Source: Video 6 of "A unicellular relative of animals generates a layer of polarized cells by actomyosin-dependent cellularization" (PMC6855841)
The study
The authors study how the ichthyosporean Sphaeroforma arctica, a unicellular relative of animals, goes from a coenocyte (one walled cell with many nuclei) to separate newborn cells. They use live imaging, staining of fixed cells, time-resolved transcriptomics and small-molecule inhibitors, as no genetic tools are available.

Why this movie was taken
It is part of the inhibitor experiments. Synchronized cultures were grown for 54 h at 12°C, then treated and filmed live for about 24 h. Six panels, left to right, labelled: DMSO (solvent control); LatA (latrunculin A, 50 µM, depolymerizes actin); CK666 (100 µM, Arp2/3 inhibitor); SMIFH2 (40 µM, formin inhibitor); MBC (carbendazim, 130 µg/ml, depolymerizes microtubules); Blebbistatin (1.25 µM, inhibits myosin II ATPase). The images are greyscale and look like transmitted light; no fluorescent marker is stated for this movie. Frames are 30 min apart; the printed clock (hours:minutes) runs from 00:00 to 23:30. Scale bar 10 µm in each panel.

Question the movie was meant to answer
Does each inhibitor change what the coenocytes do over the following day compared with the control, and if so, how?

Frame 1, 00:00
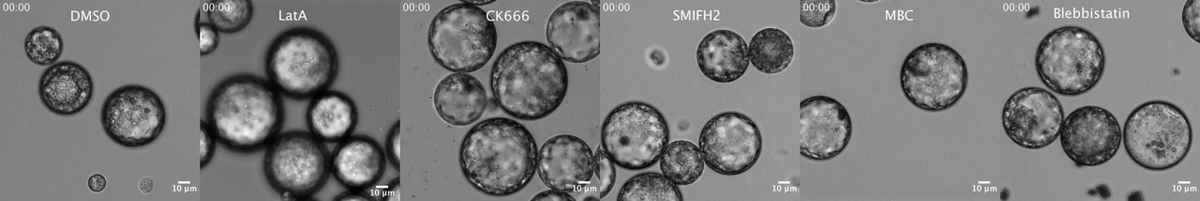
Each sphere is a *Sphaeroforma arctica* coenocyte, a single walled cell whose nuclei multiply in shared cytoplasm without cytokinesis. In this species, nuclei and much of the cytoplasm come to lie at the periphery around a large vacuolar interior. Plasma membrane then grows inward between the nuclei, partitioning the cytoplasm into a layer of cells that eventually leave through the opened wall as newborns.

Building so many membrane furrows at once should require a scaffold and force. The inhibitors separate the candidates: actin filaments themselves (LatA), Arp2/3-nucleated branched networks (CK666), formin-nucleated filaments (SMIFH2), microtubules, which could position nuclei or furrows (MBC), and myosin II contractility (blebbistatin).

At 00:00 the coenocytes in all six conditions are still undivided: their outlines are smooth and round, and no regular furrows or released clusters are visible. Several, including two in the blebbistatin close-up, have a thin granular rim around a paler interior, consistent with peripheral cytoplasm around a vacuole. Their neighbour is darker and granular throughout, and sizes vary widely, so the coenocytes are probably not all at the same stage despite synchronization. The heavier outlines under LatA probably reflect focus rather than a drug effect. Nuclei cannot be resolved without a label.

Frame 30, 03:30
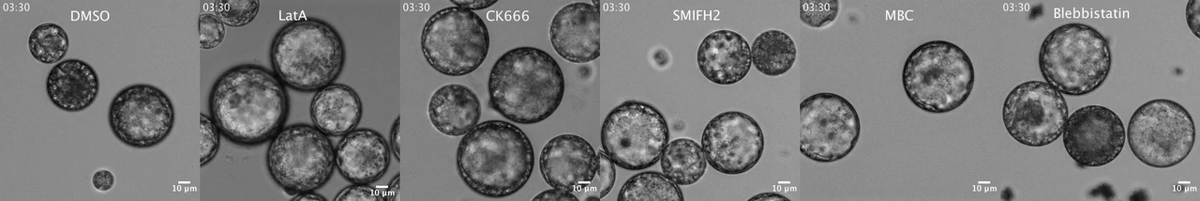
One DMSO control probably finishes partitioning its cytoplasm in this interval, while the other followed coenocytes stay undivided. The middle cell's pale centre darkens slowly until 02:30; then, between 02:30 and 03:00, the boundary between centre and rim is abruptly lost and the whole interior turns dark and coarse, edged by a beaded row of bright spots. Neighbours show no such step, so focus alone is unlikely. In this species an abrupt internal change called flip ends cellularization: the furrows converge and the cells of the new layer separate from one another (PMC13710129). The beads are therefore probably the outer ends of young cells inside a wall that is still closed, although no furrows can be traced.

The dark blebbistatin coenocyte also becomes denser, but it keeps a distinct paler centre and shows no abrupt step.

The LatA coenocytes come into focus, supporting the earlier view that their heavy outlines were optical. Their small round granules, possibly lipid droplets, sharpen and then blur with focus, so granule movement cannot be inferred. CK666, SMIFH2 and MBC coenocytes remain round and mottled. With two of the three controls also undivided, the absence of furrows under an inhibitor is not yet evidence of a block.

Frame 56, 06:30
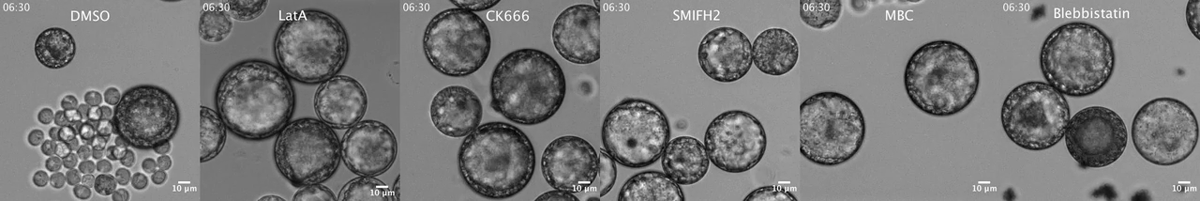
The middle DMSO coenocyte completes its cycle. By 04:00 its smooth outline has given way to a scalloped ball of bulging cells, so the wall opened between 03:30 and 04:00, within about an hour and a half of the abrupt internal change. By 04:30 the ball has come apart into roughly forty small, separate newborns, and by 05:00 they lie in a loose, nearly single layer. Each is about 12 µm wide against a 44 µm parent, so together they account for most of the parent's volume; partitioning was finished before release. By 06:30 the same newborns measure about 13 µm, so they have probably begun to grow. No empty wall is visible.

The large DMSO neighbour is now darker with a granular rim, perhaps following. None of the followed coenocytes under an inhibitor has released cells. Under MBC, however, a row of small round bodies comes into view at the edge of the field by 06:00; an unseen neighbour may have released them, but they could also have drifted in. The dense blebbistatin coenocyte, which looked comparable to the control, stays intact with a beaded rim around a paler centre. That hints at a delay or block, but one control release in asynchronous cells cannot establish it.

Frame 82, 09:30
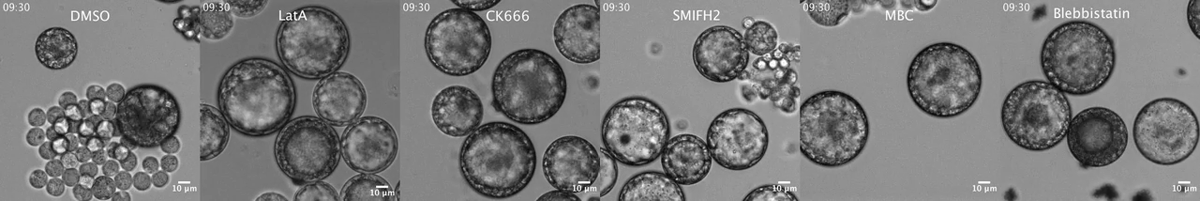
A second control parent, mostly out of view, has released its cells: by 09:30 a clump of newborns sits at the edge of the DMSO field. In the same half hour the large DMSO coenocyte, evenly granular until 09:00, abruptly turns dark and patchy and loses its paler centre, as the middle control did before release. This is probably flip, the step at which the new cells separate from one another inside the wall (PMC13710129), though individual cells are not resolved. The earlier newborns have grown to about 15 µm.

Under SMIFH2, the place of one coarsely granular, 40 µm coenocyte holds by 09:30 a loose, uneven clump of small bodies around a translucent film, with one sphere about 70% of its diameter. If all came from that coenocyte, part of the cytoplasm was partitioned and a large share stayed undivided, as too little formin-nucleated actin might produce. But the change falls between frames, unidentified dark material had appeared at another edge half an hour earlier, and the coenocyte may have been pushed out of view, so drifting is an equal possibility.

The followed LatA, CK666 and MBC coenocytes remain whole, several with a granular rim. The dense blebbistatin coenocyte is still intact, more than five hours after the first control release, strengthening the hint of a delay.

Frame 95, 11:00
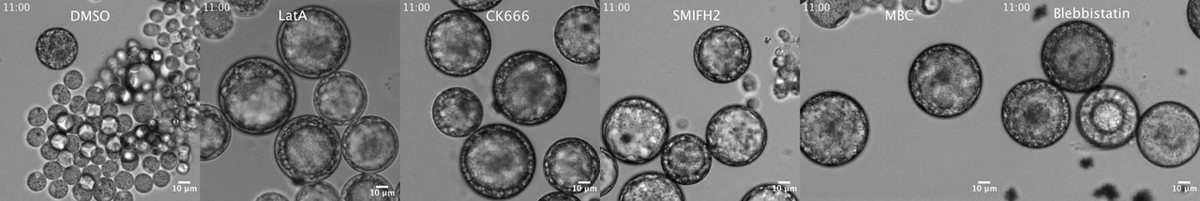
The large DMSO coenocyte releases its newborns between 10:30 and 11:00, one to two hours after it abruptly turned patchy. That order supports reading the change as flip. Its cells are piled up and out of focus, so they cannot be counted. One pale body about 28 µm wide, half the parent's diameter, lies among them, near where a large clear domain stood inside the parent at 10:00; it may be a vacuole remnant or an undivided share, so control division is not perfectly even. The newborns first seen at the field edge at 09:30 have spread further in.

Under blebbistatin, the dense coenocyte changes abruptly in the same half hour: it turns pale, with a coarse outer zone around a bright granular core, and widens from 51 to about 54 µm. A thin, striated sheet appears at its edge, resembling the folded empty walls left beside newborns in untreated cultures. The coenocyte has therefore probably shed its wall, as at normal release, but as one round, undivided body. Weakened myosin II contractility could explain the missing partitions; cytoplasmic damage is also possible.

The SMIFH2 small sphere disappears and its clump shifts toward the field edge, so partial cellularization there remains unproven. The followed LatA, CK666 and MBC coenocytes remain undivided.

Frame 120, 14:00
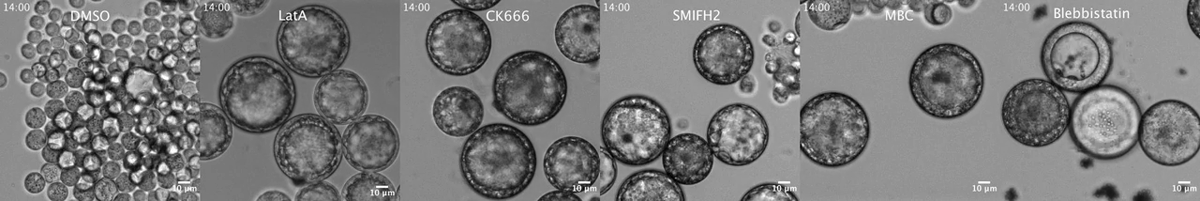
Under blebbistatin, the first cleared coenocyte keeps swelling as a single closed body. It turns smooth by 11:30 and widens from about 54 µm at 11:00 to 62 µm at 13:00 and 64 µm at 14:00, nearly doubling its volume since before it cleared; its inner compartment enlarges and small granules gather at its centre. A smooth, round outline that expands steadily suggests water entering through an intact membrane that a wall no longer restrains, rather than a cell that has already burst.

A second coenocyte now clears. At 13:00 it is still dense, but an inner compartment stands out from its granular rim. By 13:30 that compartment, probably the vacuole, is sharply bounded and pale, and by 14:00 the rim has lost its texture and dark clumps lie inside. Unlike the first, it has not widened. Whether the clearing follows failed myosin-dependent furrowing or general toxicity is unclear.

In DMSO, the small coenocyte becomes dark and radially patterned by 11:30, consistent with flip, and has released newborns by 13:00. All three controls followed have now released cells, while the followed LatA, CK666, SMIFH2 and MBC coenocytes remain whole, making inhibition or delay more plausible.

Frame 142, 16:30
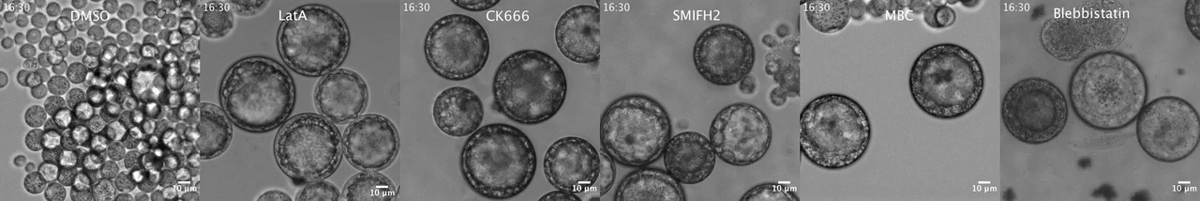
Under blebbistatin, the second cleared coenocyte bursts between 14:00 and 14:30. Its smooth, round boundary gives way to an irregular, two-lobed granular mass, and its neighbours are displaced. The mass keeps that form through 16:30 without resolving into discrete newborns, so this is lysis rather than productive release. The displacement fully uncovers the striated, lens-shaped sheet whose edge was already visible beside the first coenocyte when it cleared; its size and folds fit a cast-off wall. That first coenocyte, by contrast, survives as a closed, undivided body: it widens to about 67 µm, its granules spread outward, and its rim becomes slightly darker against the medium. Focus inverted the granules' contrast at 14:30, so renewed cytoplasmic texture is only a possibility so far.

The dense third coenocyte now shows a sharply outlined inner compartment inside its beaded rim, resembling the second about an hour before it cleared, so it may follow.

The control newborns stay separate and keep growing, those followed from the first release reaching about 18 µm at 16:00. The followed LatA, CK666, SMIFH2 and MBC coenocytes remain whole, so their failure to release is not explained by visible lysis, unlike the burst coenocyte under blebbistatin.

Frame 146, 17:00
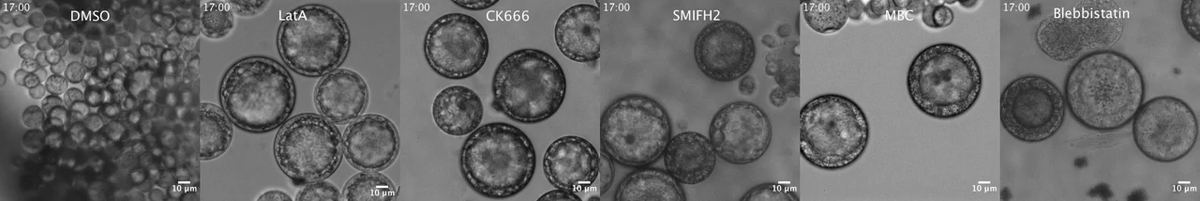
The control newborns appear to remain intact and separate: those still visible keep their round outlines and nearly the same positions. The sudden darkening across part of their group is a broad, blurred shadow that also covers the empty medium, so something out of focus has probably drifted into the light path. It is not a change in their cytoplasm, and the state of the most shaded cells cannot be judged.

Under blebbistatin, the dense third coenocyte keeps its beaded rim and inner compartment without clearing, so the expectation that it will follow the second remains untested. The first cleared coenocyte keeps its round boundary with no partitions, and the burst one remains an irregular mass, consistent with lysis being irreversible.

LatA, CK666, SMIFH2 and MBC coenocytes stay whole, with granular peripheral cytoplasm and no release. Their persistence four hours after the last followed control release strengthens the case for inhibition or a long delay, although staging still differs between coenocytes.

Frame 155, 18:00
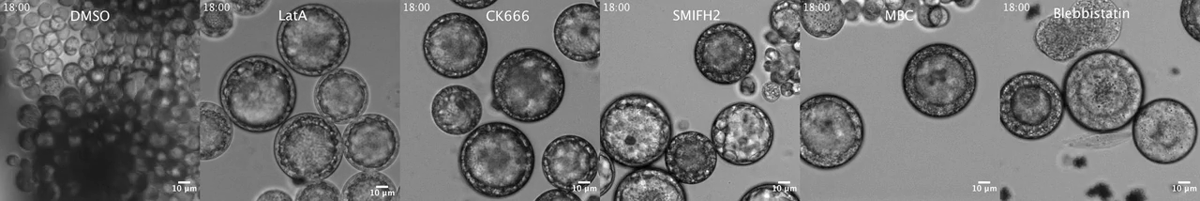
The newborn control cells remain intact and separate. As the out-of-focus shadow shifts over them and then partly lifts, cells dimmed at 17:30 reappear at 18:00 with round outlines and granular cytoplasm, in nearly the same arrangement. This supports the earlier view that the darkening lay outside the cells. Those still in the darkest area cannot be judged.

The SMIFH2 coenocytes look abruptly brighter and coarser at 18:00, but the background haze clears at the same moment and at least one dark inclusion keeps its position. The rounded bright bodies are probably vacuoles or lipid droplets already present, now better resolved, rather than new furrows.

Under blebbistatin, the dense third coenocyte keeps its beaded rim and sharply bounded inner compartment, longer than the hour or so the second took to clear. Its rim is a little paler at 18:00 than at 17:30, so clearing may be starting, though the lifting haze makes this uncertain. The first cleared coenocyte is still widening, beyond 69 µm, and looks granular again around its inner compartment, which argues that it survived. LatA and CK666 coenocytes and those followed under MBC stay whole with granular rims, so their cytoplasm persists without visible partitioning or release.

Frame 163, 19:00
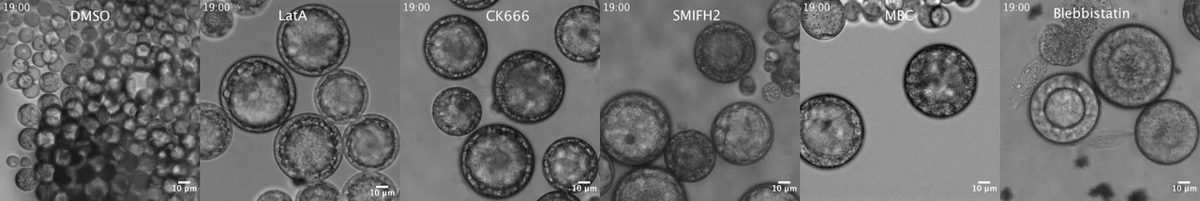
Under MBC, one coenocyte abruptly reorganizes between 18:30 and 19:00: its even granular rim and paler interior give way to dark, coarse patches with bright spots. This resembles the large control's change shortly before release, so it is probably flip, with the new cells separating inside the wall. If so, losing microtubules delays this step rather than blocking it; other experiments with the same drug also found slower furrows and a later flip (PMC13710129). Focus may add contrast, and individual cells are not resolved; release would be the test.

Under blebbistatin, the third coenocyte clears in the same half hour. Its rim, already paling at 18:30, loses its dense texture around a sharply bounded inner compartment, probably the vacuole, and it widens from 59 to 61 µm. A thin, speckled sheet appears beside it at the same time, as one did when the first coenocyte cleared, strengthening the idea that these sheets are cast-off wall. Wall shedding without visible partitioning could leave the undivided body free to take up water.

Control newborns re-emerge as the shadow lifts. SMIFH2 coenocytes dim as haze returns, and LatA and CK666 coenocytes remain undivided.

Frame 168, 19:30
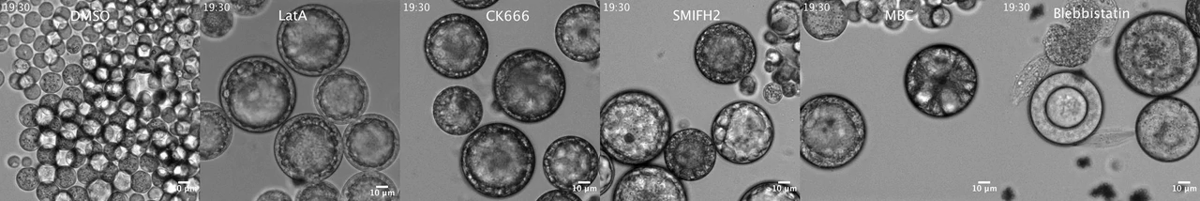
Under MBC, the reorganizing coenocyte moves further toward what looks like a partitioned state: within half an hour its coarse patches become bright, wedge-like sectors separated by dark bands converging on the centre, inside an outline still round and closed. The small control showed a similar radial pattern before releasing newborns. This strengthens the case that cytoplasm can be partitioned, late, with microtubules disrupted. The sectors look few and uneven, perhaps because nuclei or furrows are poorly spaced, but focus could merge smaller cells, and none has been released.

Under blebbistatin, the third coenocyte's rim loses more granularity and its outline grows slightly while the vacuole-like compartment stays sharply bounded, as expected if water is entering an undivided body.

Control newborns lie fully revealed as the shadow clears, round, granular and stacked in overlapping layers; the bright polygons are probably overlap and lensing, not new divisions. SMIFH2 coenocytes again look coarse as haze lifts, without clear furrows; LatA and CK666 coenocytes stay undivided.

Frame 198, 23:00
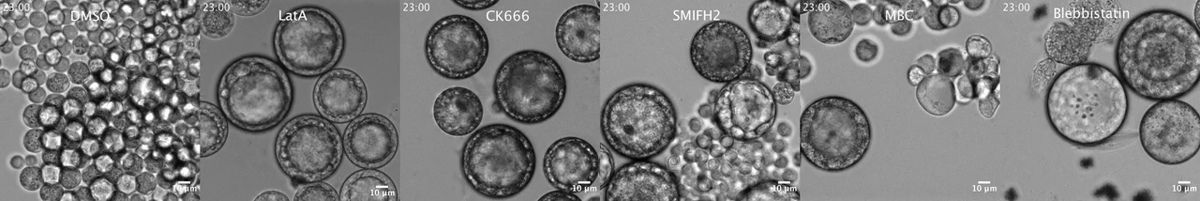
Microtubule-disrupted cytoplasm can still be partitioned, but unevenly. The MBC coenocyte stays closed and patchy until 21:30; by 22:00 it has opened into a clump of separate, very unequal bodies. The largest widens from about 28 to 34 µm by 23:00, more than half the 62 µm parent, so some of its size is swelling after release. The clump runs out of view and cannot be counted. Most control newborns were far more uniform, although the large control also left one body half its width. Uneven spacing fits other work, where this drug made nuclear spacing, furrow spacing and released cell size irregular (PMC13710129). Reorganization to release took about three hours, longer than in controls.

Under SMIFH2, the smallest coenocyte turns dark and radially patterned by 20:30, probably flip. By 22:00 a scalloped ball of cells stands in its place beside a curled, thin sheet, probably its wall; the ball loosens by 22:30 and many small cells spread by 23:00. This matches control release in form and pace, so formin inhibition looks like delay here, though the drug may have weakened.

Under blebbistatin, the third coenocyte loses its inner boundary by 21:00 and widens by about a tenth, leaving scattered granules, while the first, granular again, keeps widening to about 77 µm. LatA and CK666 coenocytes remain undivided, so their block is the most consistent.

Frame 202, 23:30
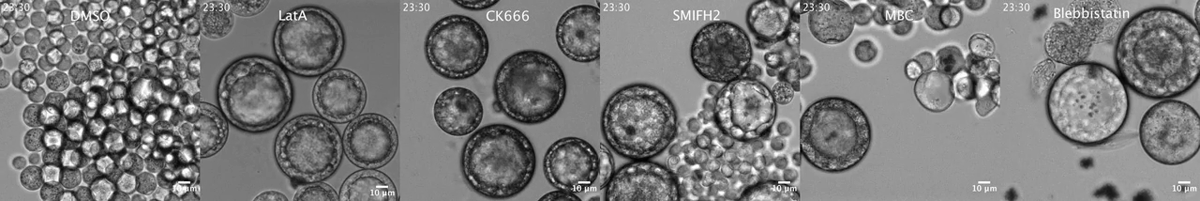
Under SMIFH2, a second coenocyte abruptly reorganizes. At 23:00 it still has a beaded cytoplasmic rim around a smooth, bounded interior, probably the vacuole. By 23:30 that boundary is lost, and dark clefts and rounded, patchy domains fill the whole body while its outline stays round and closed. The large control changed similarly one to two hours before release, so this is probably flip, when the new cells separate inside the wall. This adds to the case that formin inhibition delays cellularization rather than blocking it, but internal collapse is also possible, and the movie ends before release could test it. The paler neighbour keeps its few large peripheral compartments, which could be vacuoles or poorly spaced cells.

LatA and CK666 coenocytes end undivided and intact, consistent with a need for Arp2/3-nucleated actin. MBC's released bodies remain unequal. Under blebbistatin the first cleared coenocyte ends about 78 µm wide, half as wide again as before it cleared, with granular cytoplasm around an inner compartment: it has apparently lived on without dividing, while the third stays pale and the burst one stays a shapeless mass. With few, unevenly staged coenocytes, a permanent block cannot be separated from a longer delay.

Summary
*Sphaeroforma* coenocytes multiply nuclei in shared cytoplasm, partition the peripheral layer into cells, and release them through the wall. An abrupt internal change, flip, marks the end of partitioning (PMC13710129). Three DMSO controls did this at different times. The middle one changed by 03:00, was a wall-free ball of cells at 04:00 and gave about forty newborns by 04:30; the largest changed by 09:30 and released by 11:00; the smallest changed by 11:30 and released by 13:00. Newborns then grew, from about 12 µm at 05:00 to 18 µm at 16:00.

LatA and CK666 coenocytes stayed whole through 23:30. An MBC coenocyte reorganized at 19:00 and had opened into very unequal bodies by 22:00. Under SMIFH2, the smallest coenocyte reorganized by 20:30 and was a ball of cells by 22:00; another reorganized at 23:30. Three blebbistatin coenocytes cleared, by 11:00, 13:30 and 19:00, without newborns. One burst by 14:30; the other two swelled as closed bodies, the first from 51 to 78 µm while becoming granular again.

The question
Yes for a difference, partly for how. LatA and CK666 coenocytes neither divide nor release (compare 16:30 and 23:30), consistent with partitioning that needs Arp2/3-nucleated actin. MBC permits late, uneven partitioning (19:00, 22:00 to 23:30), matching other work in which it made nuclei, furrows and cell sizes irregular (PMC13710129); small bodies at the field edge from 06:00 may be an earlier release. SMIFH2 delays release in one coenocyte, whose newborns form in its own place (20:30 to 23:00); the drug can also inhibit myosins (PMC8121067), so formin is not the only candidate. Blebbistatin coenocytes appear to shed their wall without dividing (11:00, 19:00), but failed furrowing cannot be separated from toxicity. In the study's membrane-dye movie of the same treatments, furrows are prevented under LatA, CK666, SMIFH2 and blebbistatin but not MBC. Few coenocytes, uneven staging, unlabelled membranes and a 24 h limit leave block versus longer delay open.

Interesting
1. Under blebbistatin, a thin sheet appears beside the first and third coenocytes in the same half hour in which each clears, resembling empty control walls. Wall shedding may therefore run on schedule without partitioning, leaving one naked body that takes up water; the first also regains granular cytoplasm and may be growing. Confidence is moderate for shedding and low for growth. Wall, membrane and nuclear dyes, osmotic support and the inactive blebbistatin enantiomer would test this.

2. LatA and CK666 coenocytes keep a granular rim around a paler interior for many hours. Peripheral cytoplasm may therefore be held by vacuole pressure or microtubules rather than by dynamic actin. Confidence is moderate for the persistence and low for the cause. Nuclear and vacuole dyes with LatA plus MBC, and drug washout to check viability, would test it.

3. MBC bodies are very unequal; the largest widens from 28 to 34 µm within an hour of release. Large bodies may enclose several nuclei, be incompletely partitioned, or swell. The large control also left one 28 µm body among its small newborns, so some inequality is normal. Confidence is high for the inequality in this coenocyte and low for the cause. Counting nuclei per body with DNA and membrane stains across many coenocytes would separate these.

